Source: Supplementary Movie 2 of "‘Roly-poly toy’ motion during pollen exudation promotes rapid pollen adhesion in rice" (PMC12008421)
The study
The authors hand-pollinate rice (Oryza sativa cv. 'Koshihikari') by tapping dehiscing anthers over the stigma of a spikelet still attached to the plant, and film the first minutes after the grains land. They also measure grain volume and sample picolitre fluids for chemical analysis.

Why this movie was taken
It records two pollen grains on a stigma, viewed from the top of the grains, and accompanies a supplementary figure that follows grain position and volume over time. It is an ordinary colour recording from a digital microscope, with no fluorescent marker or stain; conditions for these observations were 26 °C and 70% relative humidity. There is one panel, with black side borders. No clock or scale bar is seen in the frames supplied; grain volumes given in the paper imply a diameter of roughly 50 µm. Playback speed and time since landing are not stated. About 90 of the 315 frames are distinct, so many repeat. The whole field may shift, so judge each grain against the stigma and the other grain.

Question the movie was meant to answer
What, if anything, changes in the position, outline, surface or appearance of each grain while it sits on the stigma?

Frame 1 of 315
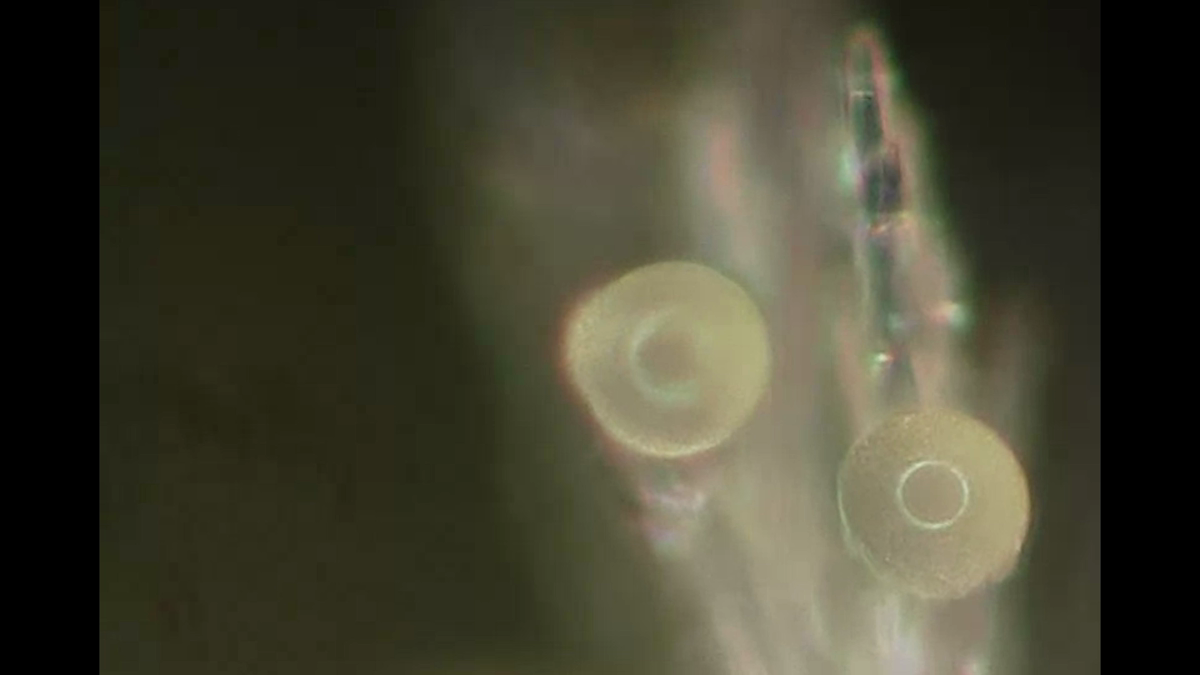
Two rice pollen grains rest on a feathery stigma, whose branches end in slender, thin-walled receptive cells; cross-walls are visible in the sharply focused branch above one grain. Rice pollen is known to be a starch-filled vegetative cell carrying two sperm, enclosed in a patterned exine with a single germination pore, which has a raised collar and a plug-like lid (PMC11130342). It is shed with a relatively high water content and usually loses viability within about five minutes in air (PMC7465243). The grass stigma is of the dry type, with no pool of free fluid, so a captured grain must secure water from the cells it touches before it dries; a tube can then leave the pore within minutes.

The experiment asks how grains behave just after capture: whether they swell, shrink, shift or turn on their supports. The description of the study's companion movie has grains exuding fluid shortly after capture and then rocking, so water may leave a grain as well as enter it.

Both grains are plump, without deep infolding, so they are not severely dried out. The grain nearer the branch is nearly round, with a finely granular wall; its neighbour is slightly flattened along one side, perhaps from local water loss or simply its viewing angle. No tube is visible, though the contact faces are hidden. The central rings look too wide to be the pore and are probably reflected illumination. One frame cannot show whether water is moving.

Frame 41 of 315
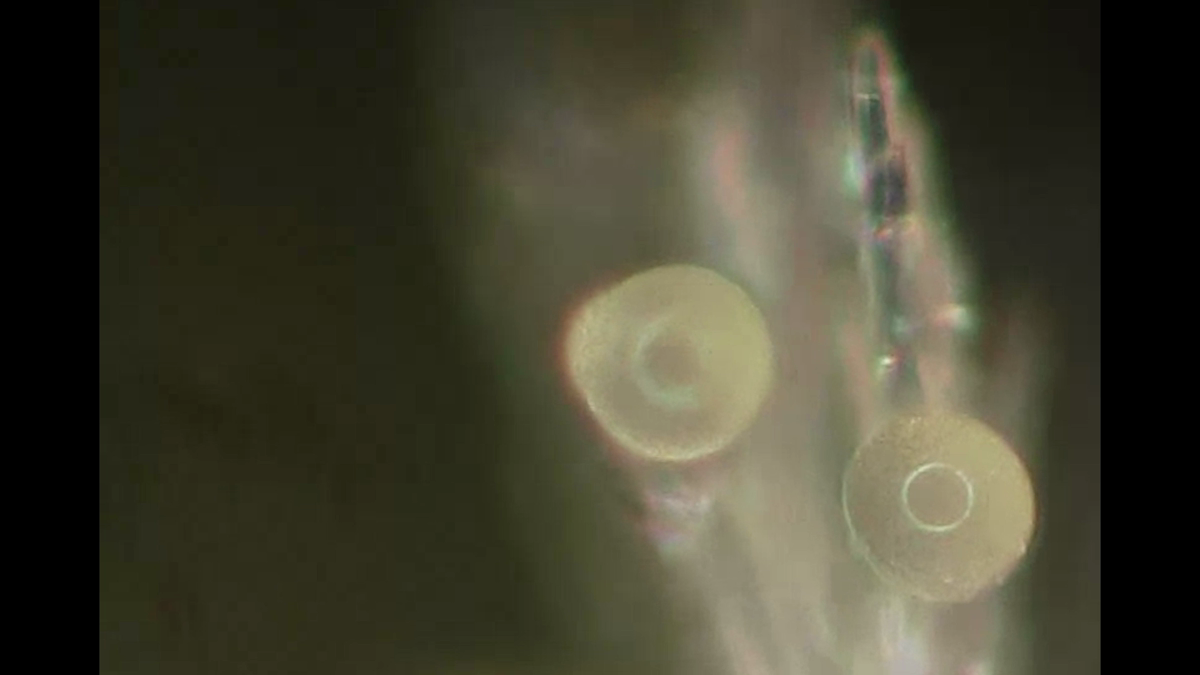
The flattened grain has begun to lean very slowly on its support, away from the stigma branch. Both grains and the branch drift together, but against the branch this grain's outline shifts by about 0.7 µm, if it is 50 µm across, and its outer shoulder comes forward a little more than the rest. Its size does not change. A slight tilt fits best, although local outward bending of the wall at the shoulder would look similar.

The grain by the branch stays within about 0.2 µm of its place and keeps its granular wall, but it is not wholly unchanged: a shallow bulge on its free side settles by about 1 µm into a flatter facet. That could be a local dent forming as water is lost there, fluid or pollen coat on the wall redistributing, or a very small turn. No tube emerges from the visible part of either grain.

Steady overall width does not prove that water exchange has stopped. Volume scales with the cube of diameter, so a change of 1% in width, hard to see here, would be about 3% in volume. Uptake at the hidden contact face could also be nearly balanced by loss from the exposed wall. Without a clock, no rate can be given.

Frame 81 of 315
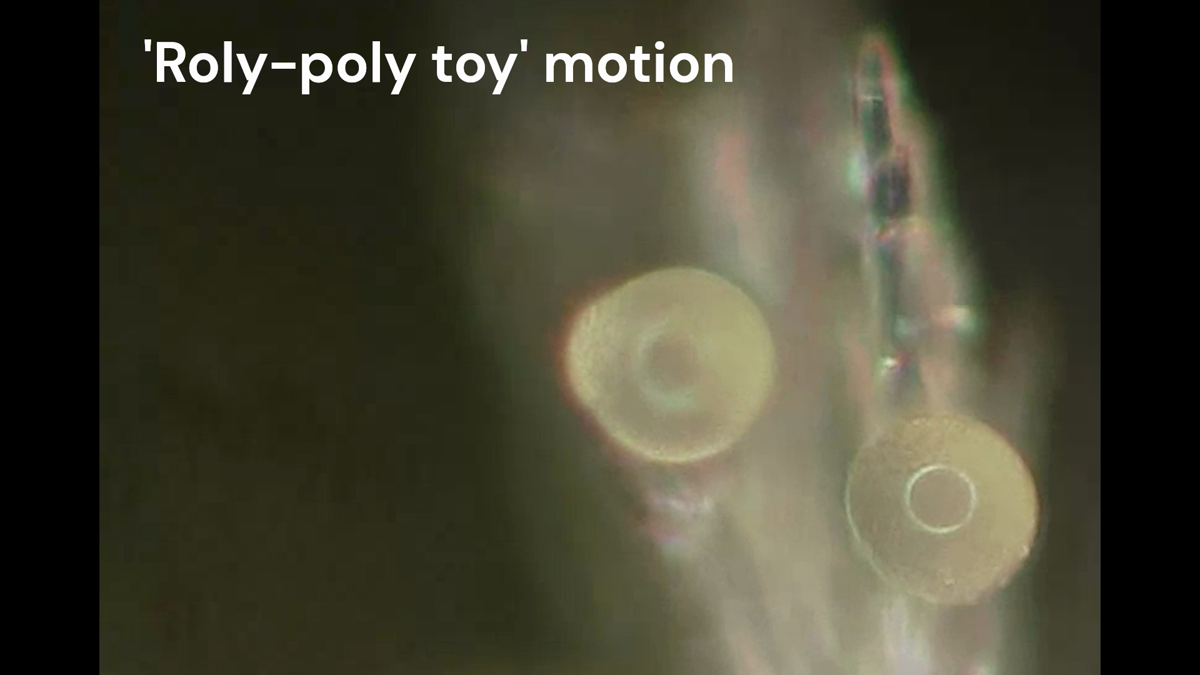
The flattened grain seems to be tilting slightly on its support while staying attached. The shoulder along its outer side now stands out a little more, with a shallow notch above it, while its overall width stays the same. That strengthens the hint at the previous step, although the change is still small. A tilt bringing a wall irregularity into profile fits better than whole-grain swelling, but local bending of the wall would look similar. The grain beside the branch keeps its size and place, and neither grain shows a tube.

The authors' caption calls this "roly-poly toy" motion, meaning rocking about a fixed base. A full back-and-forth cycle has not been seen yet. A grain this size weighs under a nanonewton, so contact forces probably outweigh gravity. Uneven water uptake, or stigma cells yielding beneath the grain, could shift the contact and turn it, but the hidden interface leaves this untested.

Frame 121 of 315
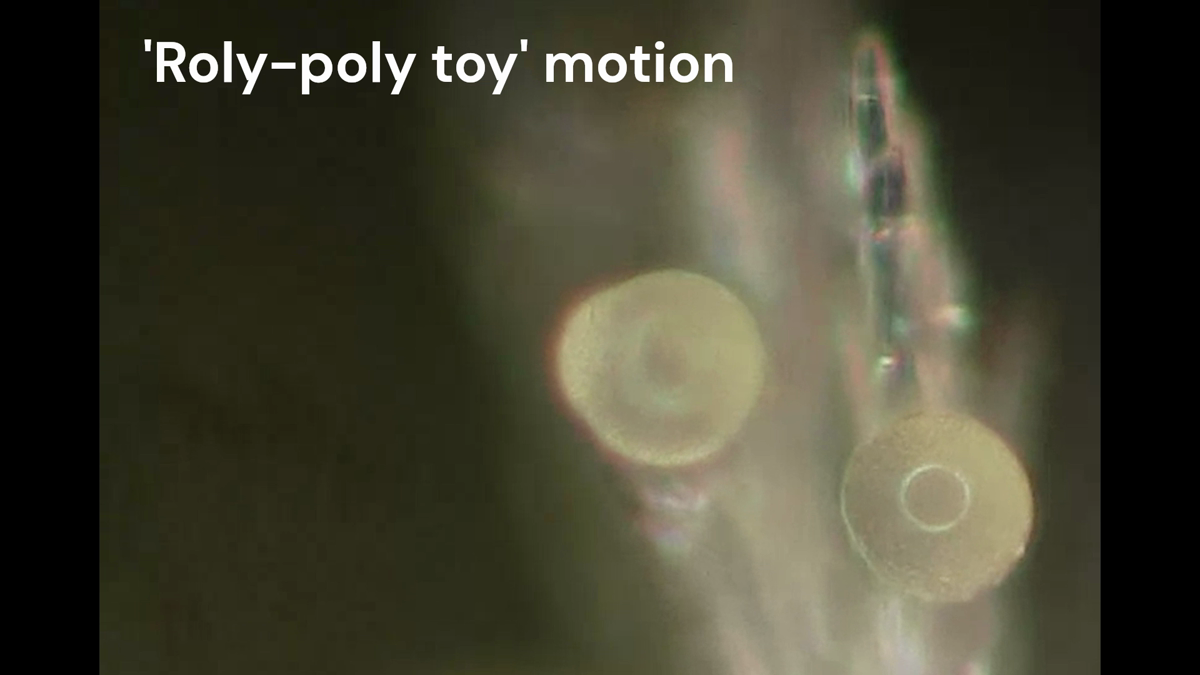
The flattened grain leans further away from the stigma branch without letting go, and its surface is changing as it does so. It shifts by about 1.6 µm against the branch, if it is about 50 µm across, its fastest movement so far. The notch above its shoulder has opened into a straighter slope, and a few faint creases now lie just inside the edge there, as if that part of the wall were coming round toward the viewer. Its width has not measurably changed, so a tilt still fits better than whole-grain swelling.

Over the same interval the ring of light reflected from its upper face loses about a quarter of its contrast, while its neighbour's ring stays clear and complete. A tilt or a change in surface relief would blur it; so would a film of fluid spreading over the wall. In the companion movie the authors label a similar loss of surface contrast as pollen exudation, making the grain look more transparent, but here the reflection alone cannot separate these.

The neighbour stays seated against the branch, so the lean belongs to one grain and its own contact rather than the whole stigma. The turn is gradual and has not reversed, so rocking back and forth remains unseen. No tube shows on either grain.

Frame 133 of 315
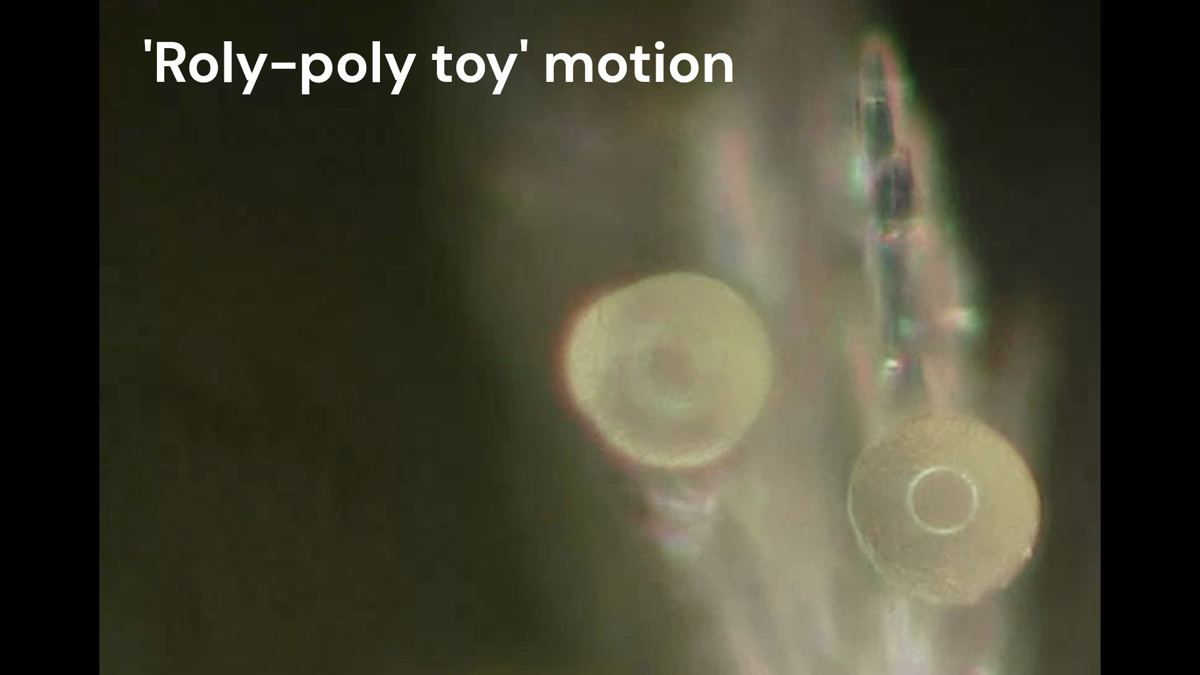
Neither grain measurably changes over this short interval. Both grains and the stigma branch shift together by nearly the same small amount, so the stigma has moved under the lens, carrying its grains, and neither grain has travelled over the receptive cells. The flattened grain keeps its width, its shoulder and the straight slope above it. Any further smoothing there is too slight to separate from blur, so its earlier tilt has neither clearly advanced nor reversed.

That both grains follow the stigma without slipping fits firm adhesion at their hidden contacts, probably through the sticky pollen coat meeting the stigma surface, though a movement this gentle is a weak test of grip. Water may still be entering: a small gain would not show in outlines this steady. Neither grain shows a tube, and the rocking named in the caption has still not completed a cycle.

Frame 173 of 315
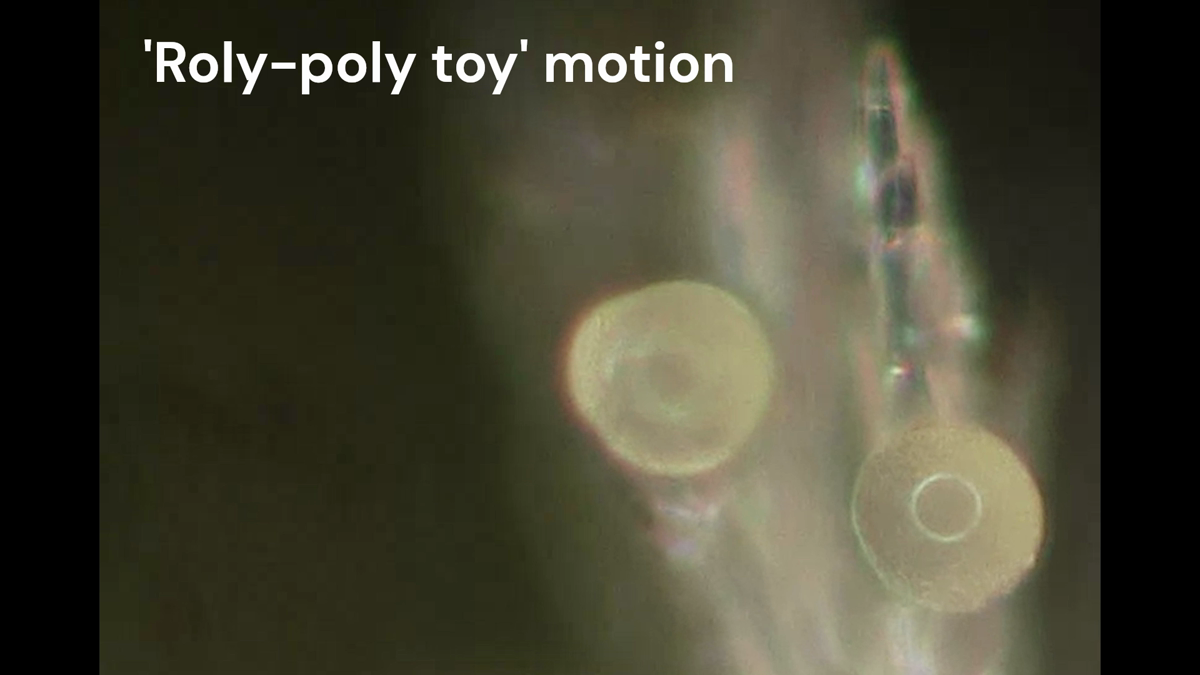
The flattened grain changes again while staying attached, and the change is concentrated at its shoulder. A paler, granular patch of wall now stands out inside that edge, bounded by a faint curved crease, and the slope above it looks slightly hollowed. The patch sharpens gradually before the stigma shifts and carries both grains with it. The simplest reading is a further small tilt that brings an uneven part of the exine into view. This weakens the earlier idea that rising turgor was smoothing a dent, because the irregularity is becoming more distinct. The wall could instead be buckling inward locally, as it might if that exposed side lost water faster than the contact face supplied it; a change in lighting angle may add to the contrast.

Any width change is too small to trust. The neighbour, under the same air and on the same stigma, keeps its outline and texture, so the cause probably lies in the flattened grain or its own contact. Neither shows a tube, and a clear return swing is still unseen.

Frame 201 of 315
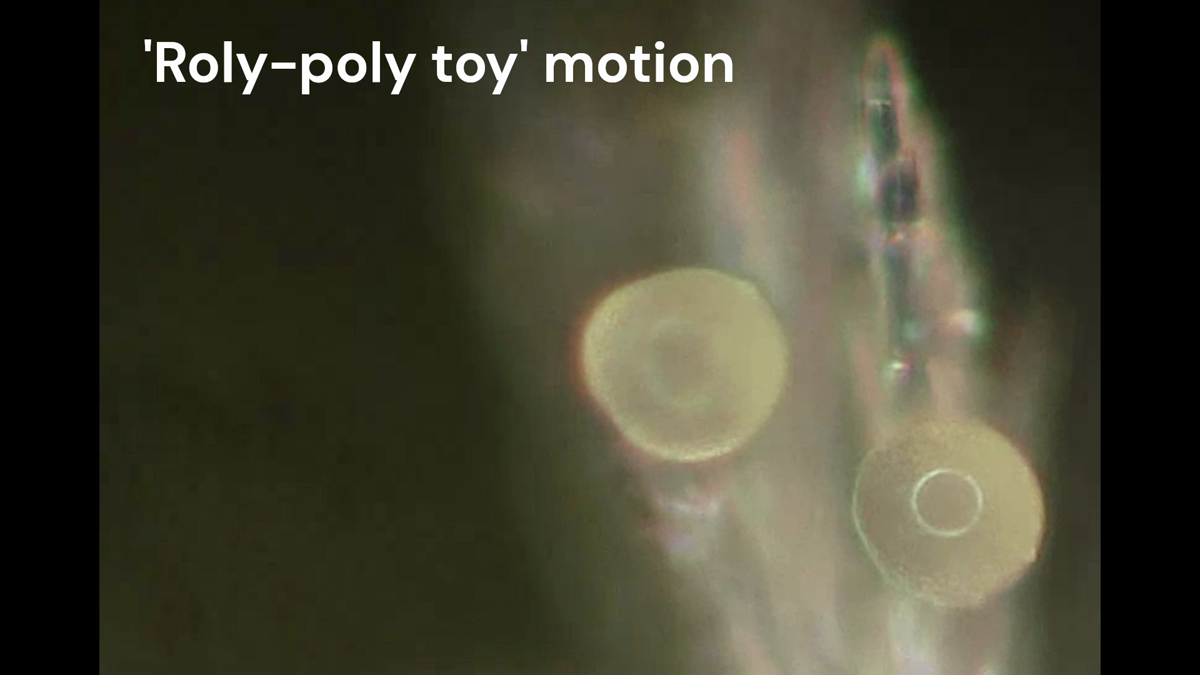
The flattened grain abruptly reverses its slow lean: after sitting almost still for most of this interval, it lurches toward the stigma branch and equally toward the stigma tip within a few frames. The branch and the other grain barely move, so this is not the stigma drifting. The displacement is nearly 4 µm if the grain is about 50 µm across, against roughly 3 µm of lean the other way since the start. This is the first return swing, and it fits the 'roly-poly' name, though one reversal is not repeated rocking.

Its surface changes in the same step. The granular patch and crease disappear from view, the reflection on its face fades further, the outline becomes rounder, and a slight corner appears on the side facing the branch. The grain also measures about 1% narrower, which the turn could explain. A turn about a hidden, still-adhering contact explains the movement better than swelling, but quick local reshaping of the wall or fluid on its surface could add to the change in appearance.

A pause followed by a jump suggests strain released at the contact, perhaps as adhesion gives way or fluid wets the gap and pulls the grain into a new position. A draught is less likely, because the neighbouring grain and branch stay still. No tube is visible.

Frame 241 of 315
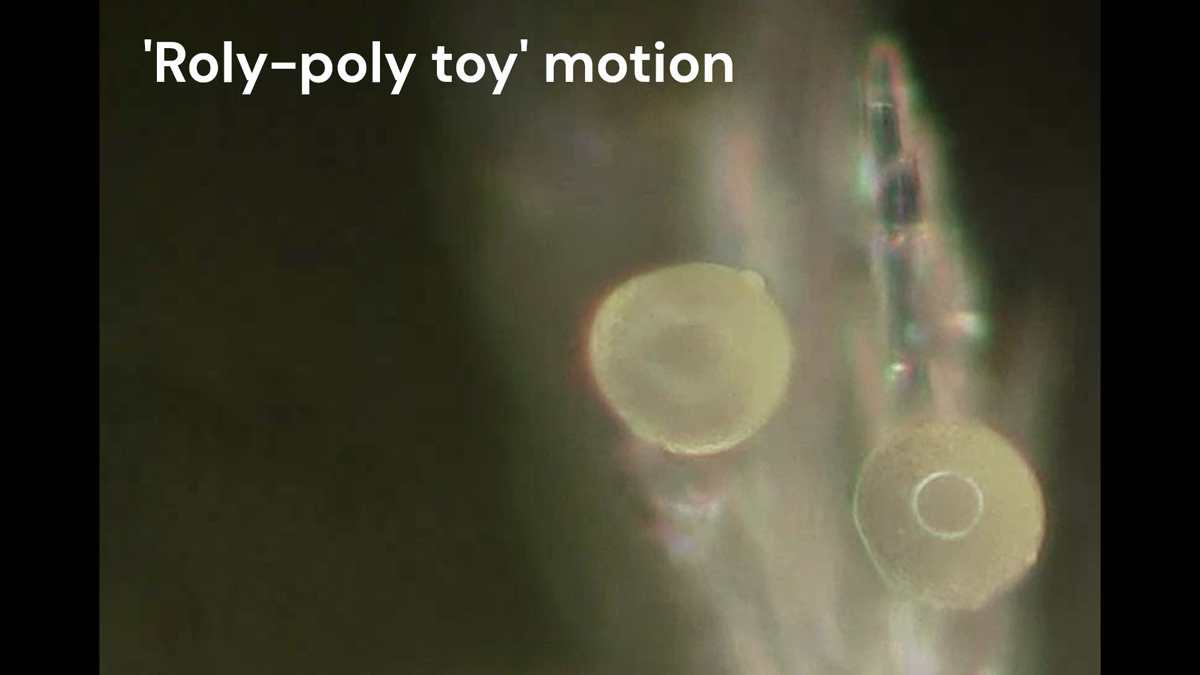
The flattened grain's jump dies away into a slow creep in the same direction, and a small blunt knob grows out where its wall showed only a slight corner. The grain moves about 2.6 µm further, mainly toward the stigma tip and less toward the branch, fast at first and then ever more slowly without a separate second step. It stays attached. That decay fits a grain settling against a sticky, viscous or yielding contact after its release. It has now moved well past its starting place.

The knob stays at the same place on the outline as it becomes more distinct, reaching roughly 6 µm across and standing less than 2 µm proud. It may be a bead of fluid exuded by the grain: in the companion movie, knobs that look the same appear on a grain after it rolls, are labelled exudation by the authors, and swell into clear droplets. It could instead be the rim or lid of the germination pore coming into profile or being lifted by pressure from within; these two ideas are compatible if fluid leaves through the pore. No tube is extending.

The grain's overall size stays nearly constant and its neighbour remains steady, again pointing to a local cause.

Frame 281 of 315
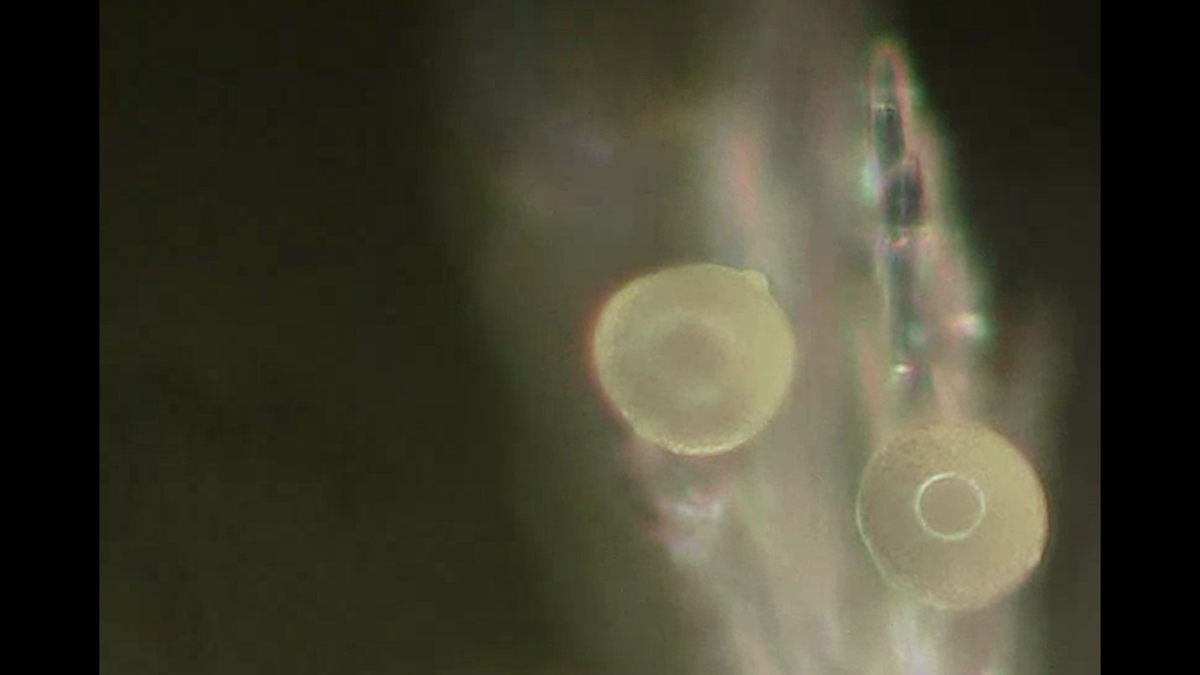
The flattened grain has settled after its swing back toward the branch, and it stays attached in its new orientation. It and its neighbour drift with the stigma branch by almost the same small amount, leaving less than about half a micrometre of relative movement if the grain is roughly 50 µm across. The contact therefore seems to be holding again, which fits one quick release followed by a slow settling better than continuous rolling.

The knob stays at the same place on the wall and may stand out slightly more sharply, with a clearer notch on either side, but it does not lengthen. A bead of exuded fluid held on the wall, or a fixed structure such as the rim or lid of the pore, would both look like this at such an early stage; an exuding bead should go on swelling, and that is not seen yet. There is no support for an extending tube. Neither grain measurably changes size, so any net water gain or loss is too small to read here.

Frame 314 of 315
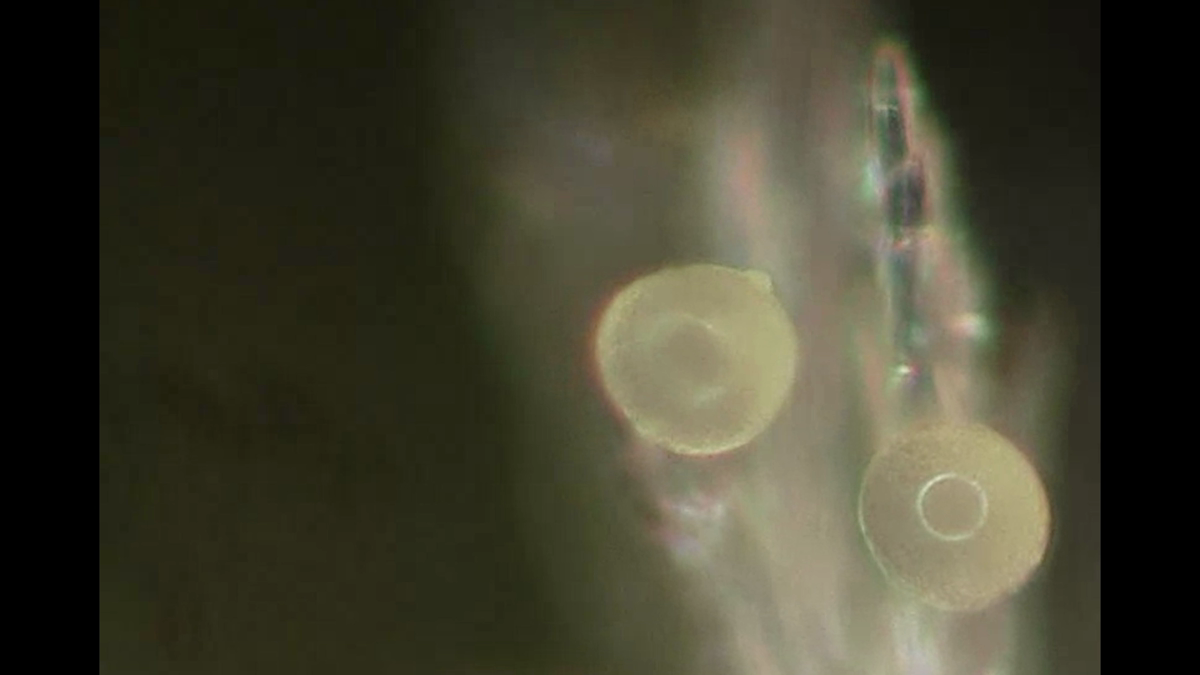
The flattened grain stays anchored in its new orientation, but the surface of its upper face is still changing slightly. Both grains and the stigma branch drift together, so there is no new slip, and neither grain's width clearly changes. The light reflected from this grain's face gradually becomes stronger and uneven, with a brighter crescent on the side toward the knob, while its neighbour's reflection stays a clean circle. That argues against a shared lighting change and suggests the wall there is tilting a little or its curvature is changing, perhaps through a shallow inward dent as water is lost, or through fluid spreading or draining on the surface.

The knob does not lengthen, so it is not a growing tube; it remains either a small bead of exuded fluid or the rim or lid of the pore. No tube is visible by the end.

Overall, one grain leaned slowly away from the branch, swung back quickly past its starting place and settled, while its neighbour kept its place apart from slight local flattening of its outline. The cause is therefore probably local to the moving grain or its contact. The frames show one reversal but no repeated rocking, and they cannot rule out small volume changes.

